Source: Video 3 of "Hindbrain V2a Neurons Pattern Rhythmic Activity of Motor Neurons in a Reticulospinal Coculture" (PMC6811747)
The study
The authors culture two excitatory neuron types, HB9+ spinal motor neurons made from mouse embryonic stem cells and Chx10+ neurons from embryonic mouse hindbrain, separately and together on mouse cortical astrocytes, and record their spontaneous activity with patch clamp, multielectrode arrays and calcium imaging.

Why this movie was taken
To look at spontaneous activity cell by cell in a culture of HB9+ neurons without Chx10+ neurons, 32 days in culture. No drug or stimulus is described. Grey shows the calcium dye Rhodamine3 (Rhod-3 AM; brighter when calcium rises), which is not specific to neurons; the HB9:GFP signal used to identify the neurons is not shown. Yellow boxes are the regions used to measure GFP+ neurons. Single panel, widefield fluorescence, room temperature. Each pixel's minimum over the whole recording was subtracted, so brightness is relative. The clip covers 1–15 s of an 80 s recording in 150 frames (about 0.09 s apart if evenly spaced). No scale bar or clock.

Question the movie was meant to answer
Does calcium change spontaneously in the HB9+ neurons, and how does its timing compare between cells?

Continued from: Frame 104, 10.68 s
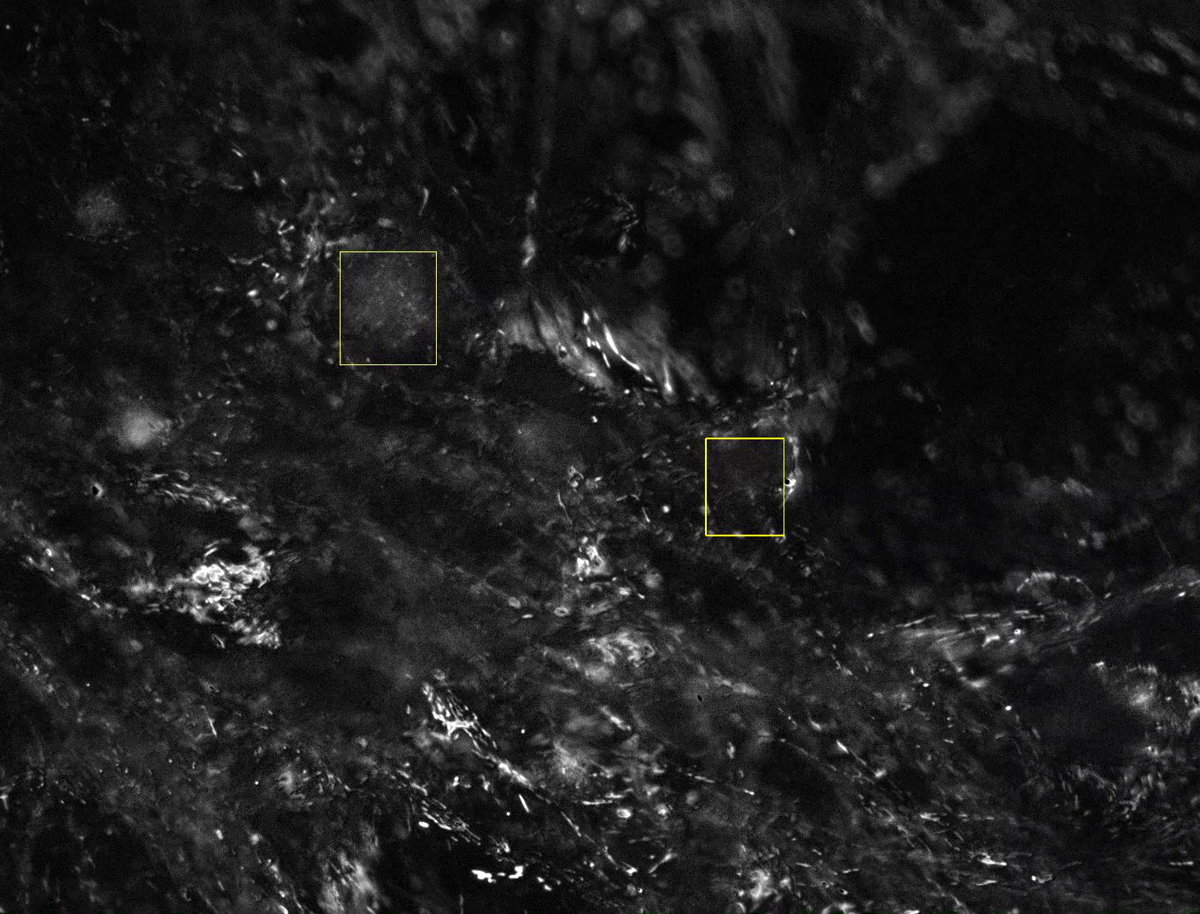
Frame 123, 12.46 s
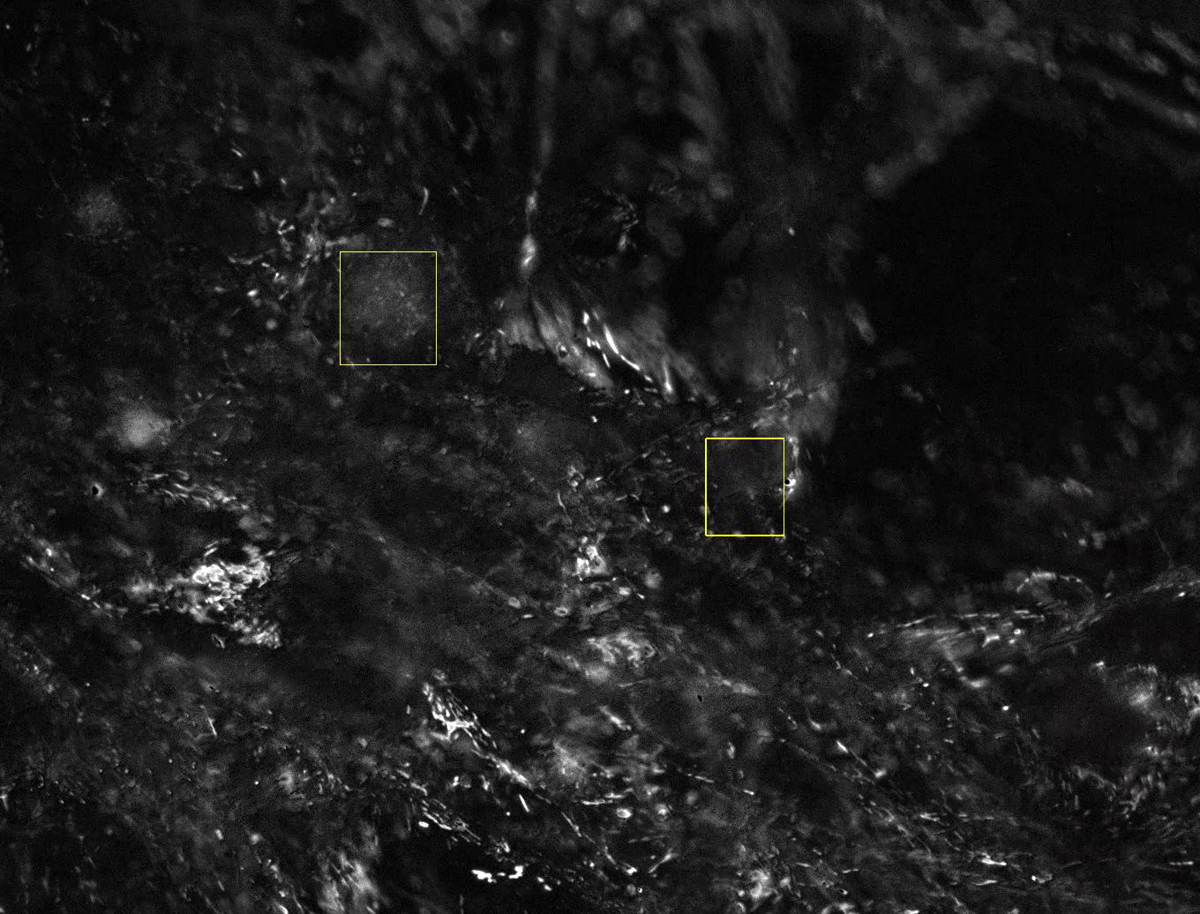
The network fires no burst through 12.46 s, about 4.0 s after the third began. This is now slightly longer than either earlier wait, so the rhythm is irregular rather than steadily speeding up. Single cells are not silent: the beaded neuron between the boxes fires at 10.77, 11.15, 11.62, 12.09 and 12.46 s, roughly every 0.4 to 0.5 s, and calcium builds in its process because each transient arrives before the last has cleared. The cell below the right boxed neuron fires small transients too.

A broad, flat cell just above and beside the right boxed neuron slowly raises its signal. The part nearest that neuron rises from about 11.3 s, and the middle of its fan-shaped sheet only from about 12.0 s, so the signal is already travelling away from the neuron. A rise over more than a second, confined to one territory, is unlike the volleys. It probably reflects store release in an astrocyte. Neurotransmitter from earlier firing might have triggered it, but one event cannot show that.

The right HB9+ neuron itself stays near baseline, with a slight lift beside the sheet. The left one holds its glow, so neither shows a sharp event of its own.

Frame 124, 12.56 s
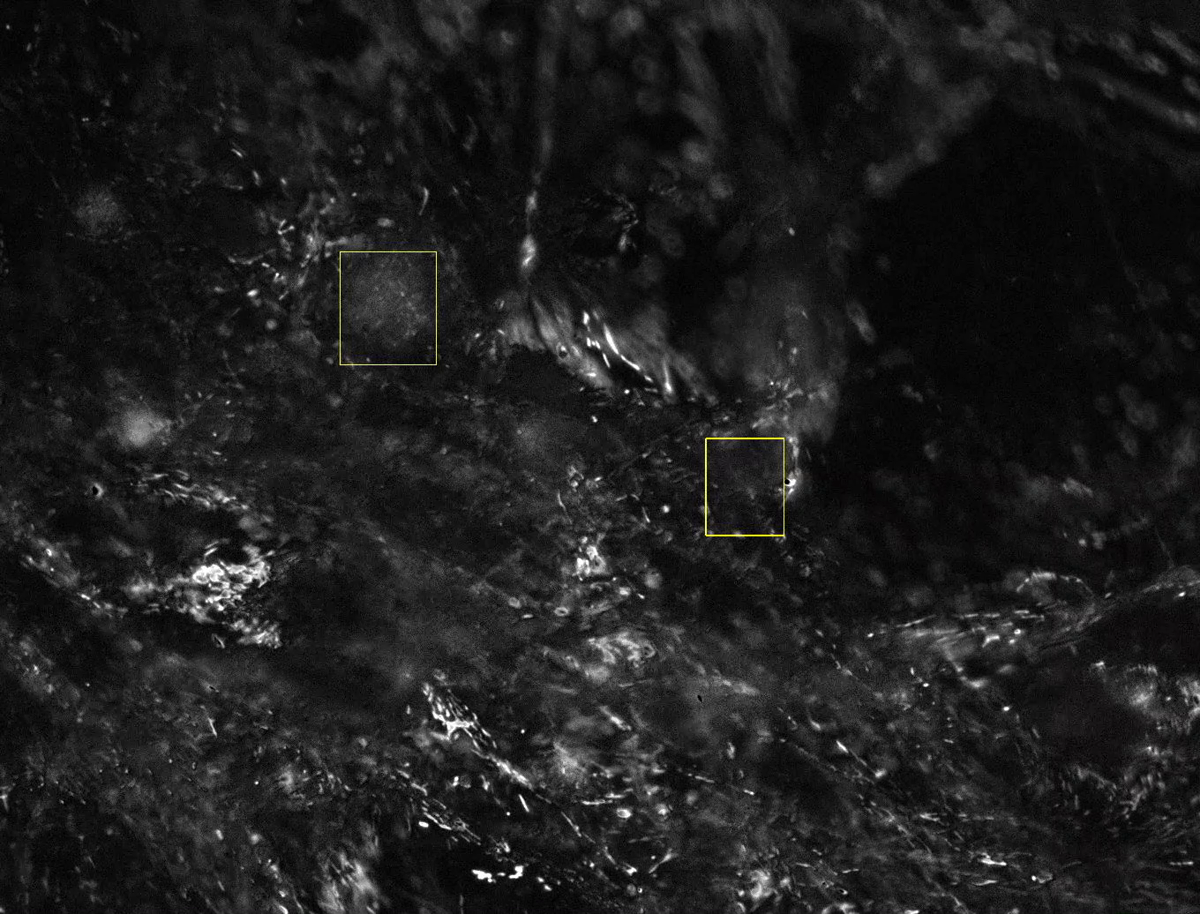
The network appears to be starting a fourth volley, about 4.1 s after the third began. Within this 0.1 s, a soft calcium rise lifts the haze below the right boxed neuron and the neurites toward the lower left, while a thin, probable axon reappears in the dark upper right. The rise is weak, but it recurs in the same structures as before, which favours the first spikes of a synaptically recruited burst over chance flicker. The waits of 3.9, 2.7 and 4.1 s suggest that recovery permits the next burst without fixing its moment, so chance firing in a few cells may trigger it.

Neither boxed HB9+ neuron shows a clear rise yet. In the fan-shaped, probable astrocyte the middle of the sheet keeps brightening, as its wave moves on independently of the volley. The beaded neuron between the boxes fired at 12.46 s, one frame before this onset, and its process now merely decays. It has fired many times without a burst following, so a causal link is doubtful.

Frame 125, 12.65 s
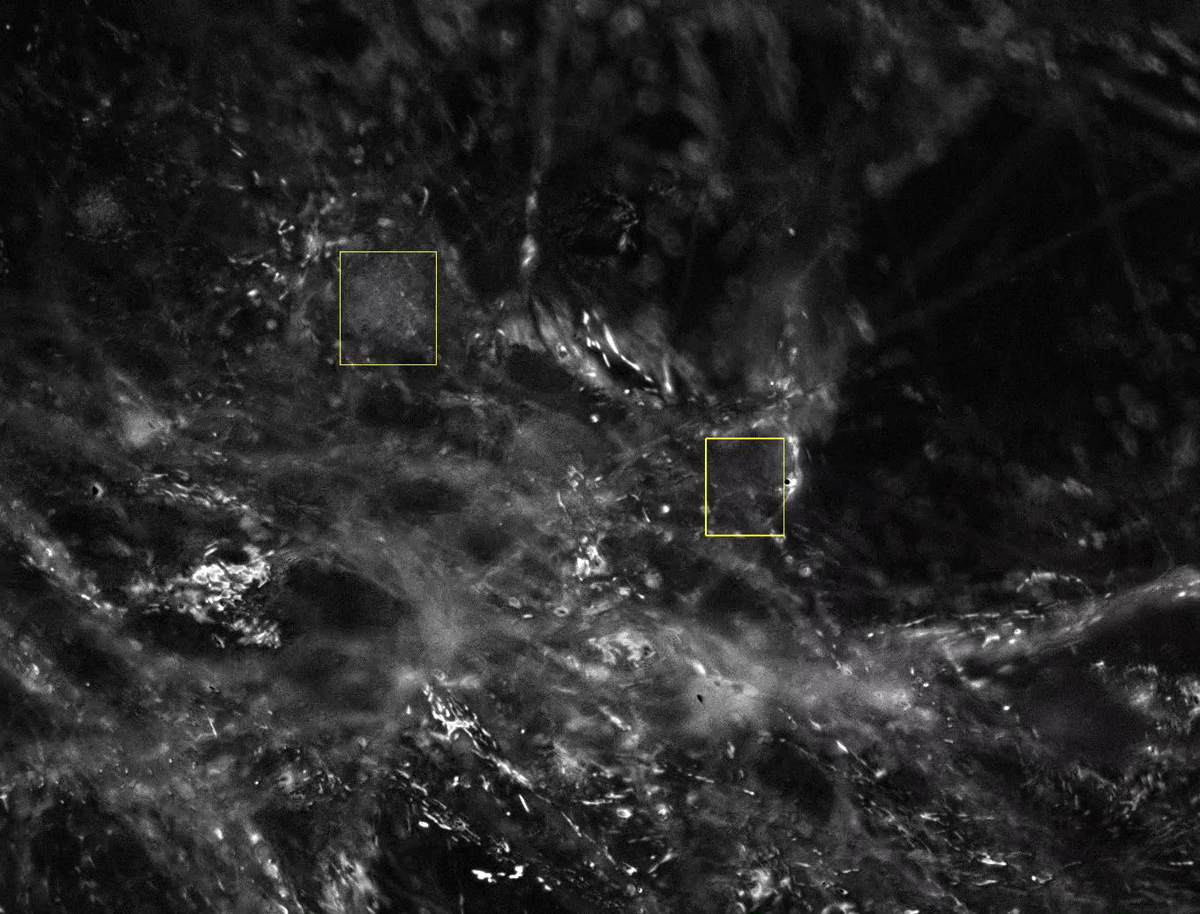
The fourth volley is confirmed as a network-wide burst: within about 0.09 s, neurons across the culture take up calcium steeply. The neurite web below the left boxed neuron, the broad area below the right one and the bundle toward the right edge brighten together, and several long, probable axons reappear across the dark upper right. This re-recruitment of the same structures strengthens the case for one recurrently coupled network, probably driven by excitatory synapses.

Both boxed HB9+ neurons rise sharply in this frame, the left by about 14 grey levels and the right by about 17, and the large rounded cell between the boxes brightens with them. The right box regains its curved band. The two boxes are again simultaneous to within a frame, but the tissue around them rises equally, so the contribution of each soma remains uncertain.

The beaded process between the boxes does not jump with this burst; it goes on decaying from its own transient at 12.46 s. Its neuron therefore does not always follow the network. The fan-shaped, probable astrocyte continues to brighten, with the volley's neurites overlapping it.

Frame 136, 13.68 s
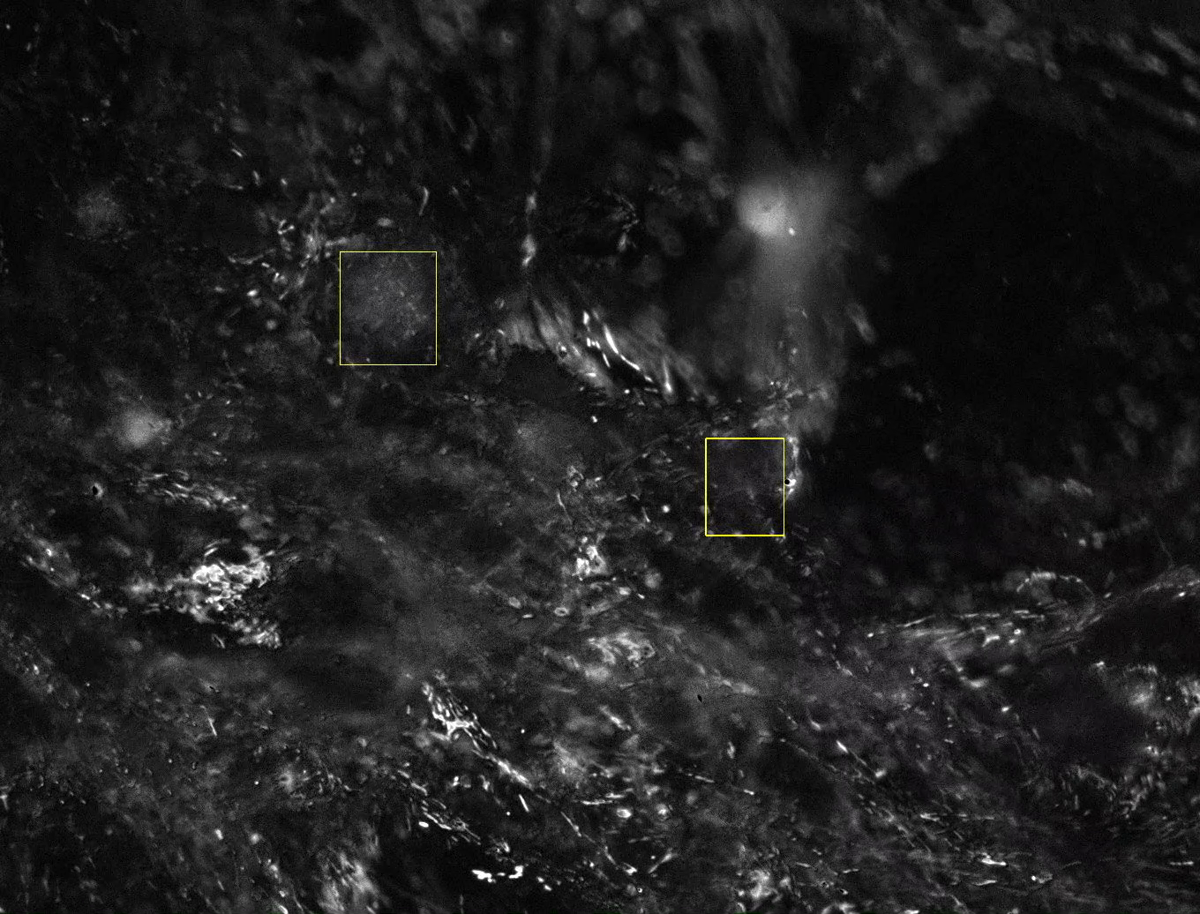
A calcium wave runs through the probable astrocyte above the right boxed HB9+ neuron while the fourth neuronal burst dies away. The part of the sheet near that neuron lit first and the middle next; its far part rises steeply from about 12.65 to 13.0 s. A rounded body there, probably the soma, starts to brighten by about 13.0 s and climbs steadily through 13.68 s. Such directional travel suggests regenerative release from internal stores, with calcium and IP3 recruiting receptors along the cell. In mouse hippocampus, astrocyte signals likewise tend to travel from processes to the soma over seconds (PMC11089000). It also makes focus drift unlikely, since neighbouring structures stay put. The rounded body could instead be a second, coupled cell. Because the sheet lit before the fourth volley, that burst did not start the wave, though it may have boosted it.

The neurons clear calcium fastest until about 13.0 s, as after earlier bursts, and probable axons fade. Both boxed HB9+ neurons fall with the network, losing most of their burst rise, and neither follows the glial wave. The beaded neuron fires again at 12.93 s and the cell below the right box at 13.21 s, both without a burst.

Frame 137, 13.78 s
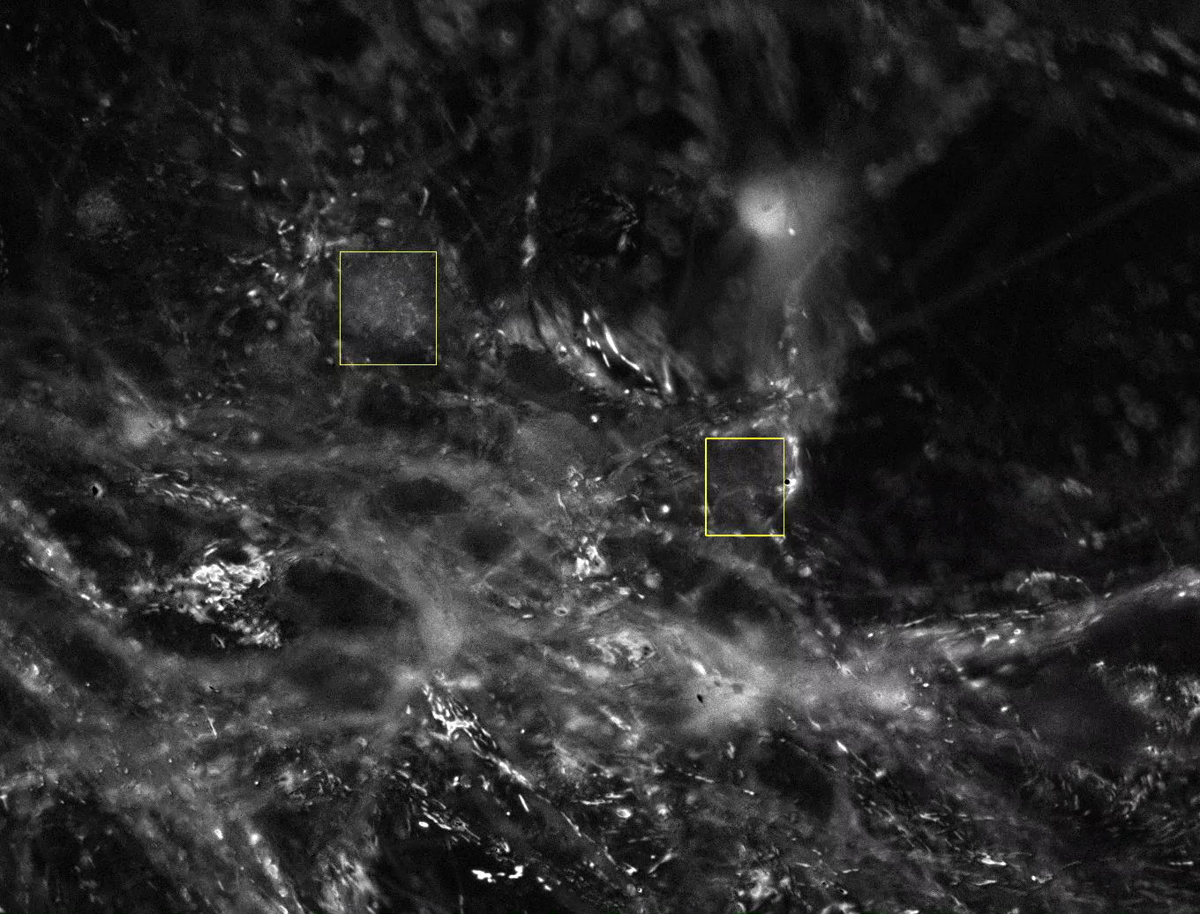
The network fires a fifth volley only about 1.2 s after the fourth began. Within 0.1 s, neurons take up calcium in the same structures as before: the converging neurites, the broad area below the right boxed neuron, the right-edge bundle and the probable axons at upper right. The earlier waits of 2.7 to 4.1 s were therefore longer than recovery strictly requires, which favours chance triggering or changing excitability. Calcium left over from the fourth burst might help by boosting transmitter release.

The probable astrocyte's rounded body keeps brightening. Its wave preceded this volley and could have raised excitability through released transmitter, but earlier volleys needed no visible wave, so coincidence is equally plausible.

Both boxed HB9+ neurons jump in this frame with the network, the left by about 12 grey levels and the right by about 16, and the large rounded cell between the boxes brightens clearly. The right box regains its curved band. Equal rises in the surrounding tissue still leave the share of each soma open.

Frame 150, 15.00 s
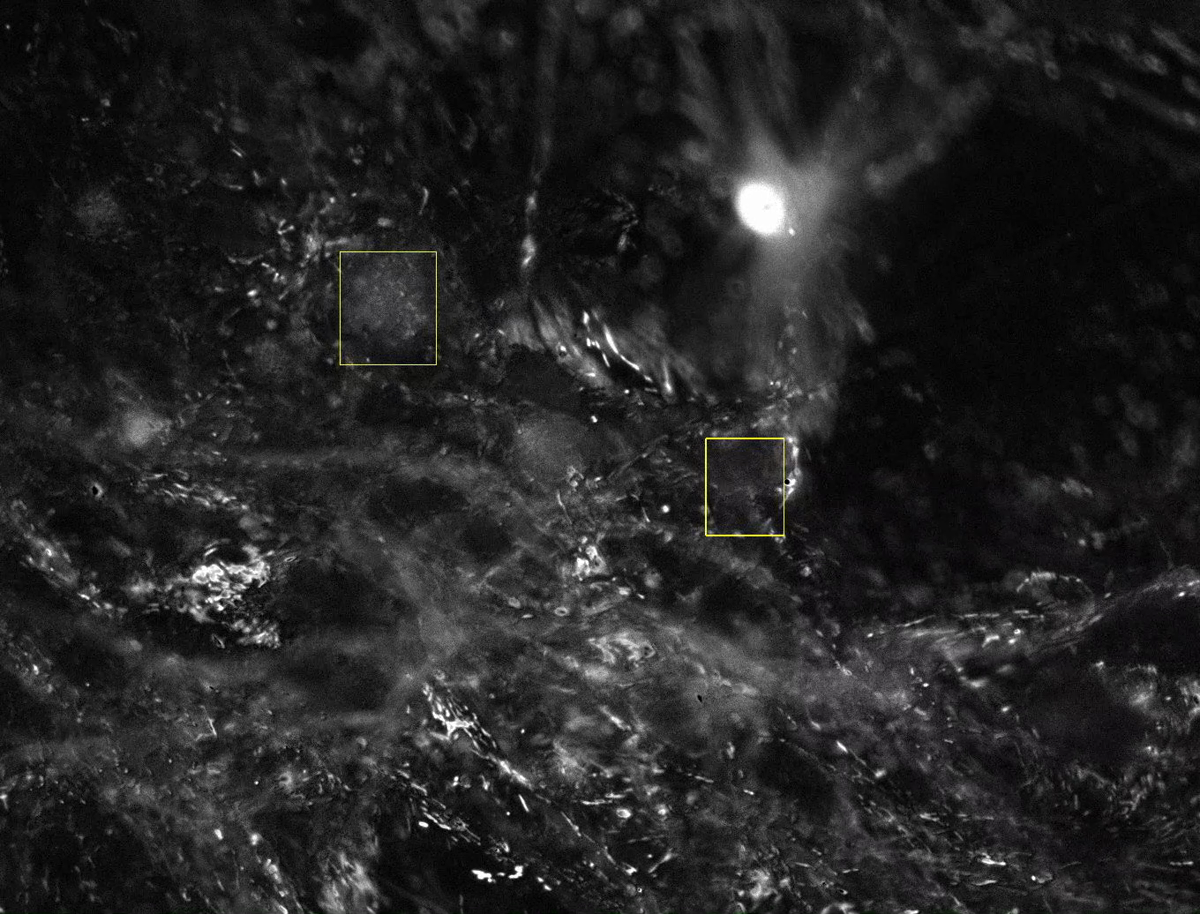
The probable astrocyte's calcium wave passes through its cell body and out into its other processes, while the fifth neuronal burst peaks and clears. The rounded body brightens until parts of it saturate from about 14.1 s, hiding its true peak, and processes radiating away from the right boxed HB9+ neuron light up from about 13.9 s onward, still rising at 15.00 s. This star shape around one body supports a single astrocyte over the second, coupled cell suggested earlier. Sustained store release, probably IP3-driven, fits a rise that continues as the neurons fall quiet.

The neurons peak near 13.97 s, then clear calcium fast and later slowly, as before. This burst is robust despite its 1.2 s wait, so synapses were not badly depleted. The beaded neuron between the boxes resumes its own firing at 14.34 s as the burst fades.

Both boxed HB9+ neurons peak with the network at 13.97 s and lose about 80% of their rise by 15.00 s; the left then rests on its slow glow. Across five bursts the two boxes have risen and fallen together within about a frame, so their signals are synchronous. Because the tissue around each box changes as much, no rise can be assigned to a soma alone.

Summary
HB9+ motor neurons on astrocytes fire in collective bursts: spikes open voltage-gated calcium channels, neurites and some somata fill together, and pumps, exchangers and buffers then lower calcium over seconds. Probably recurrent excitatory synapses recruit the network, although the movie identifies no transmitter. Five volleys began near 1.85, 5.70, 8.42, 12.56 and 13.78 s, each engaging largely the same neurites within about 0.1–0.3 s, then decaying fast and later slowly. The waits of 3.9, 2.7, 4.1 and 1.2 s suggest that recovery permits the next burst without timing it exactly.

Between bursts single neurons keep firing. One, seen as a beaded process between the boxes and linked branches far away, spikes on its own schedule, reaching about two transients per second by 11–12.5 s. A cell below the right box fires small solitary transients and also leads the second burst by one frame. At 10.30–10.40 s a lower-left bundle fires alone and the volley fails to spread.

After the first burst the field settles higher than at 1.00 s, but further bursts add little, except in the left boxed cell, whose glow climbs slowly.

From about 11.3 s a probable astrocyte developed a slower wave, which reached its cell body by about 13.0 s and its other processes from 13.9 s.

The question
Calcium changes spontaneously, and signals in the two HB9+ boxes rise and fall together, within about one frame (0.09 s), in all five bursts: they peak at 2.13, 5.79–5.98, 8.61, 12.65–12.74 and 13.97 s. That supports synchronous activity without Chx10+ neurons.

The limit is that the tissue just outside each box rises as much, with crossing neurites visible in both. The movie therefore shows synchrony of the boxed regions, and probably of the cells, but cannot isolate the somata. Not every neuron is locked to the network, as the beaded neuron shows, so this culture mixes collective bursts with independent firing. Traces from all 80 s with local background removed, and the HB9:GFP image, are needed.

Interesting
First, a neuron below the right box lights up 0.09 s before the rest at 5.70 s, together with swellings clustered around both boxed neurons, probably its axon terminals. It is also ahead at 1.85 and 8.42 s. It may help to trigger bursts, yet it often fires alone without one. I am confident of the timing, less so of the cause. Stimulating or silencing that one cell while imaging would test it.

Second, the beaded neuron's transients persist between bursts, which suggests intrinsic spiking. In spinal cord cultures, blocking AMPA receptors stopped network bursts but left asynchronous intrinsic firing at about 30% of electrodes (PMC7198714). I am confident that distant branches fire together, not that the cell is HB9+. Adding an AMPA blocker here should spare it, and a persistent sodium current blocker should stop it.

Third, the probable astrocyte's wave travels from one process to the soma and then into other processes over about three seconds, which suggests regenerative store release. I am fairly confident of the wave, less so of the cell type. Astrocyte-specific GCaMP and blocking IP3 receptors would test it; many waves aligned to burst times would show whether it influences bursts.

Fourth, the left boxed cell stays above its starting level and climbs between bursts. Slow somatic calcium, glial signal or a change in imaging could each cause this. A calcium-insensitive reference dye would separate them.

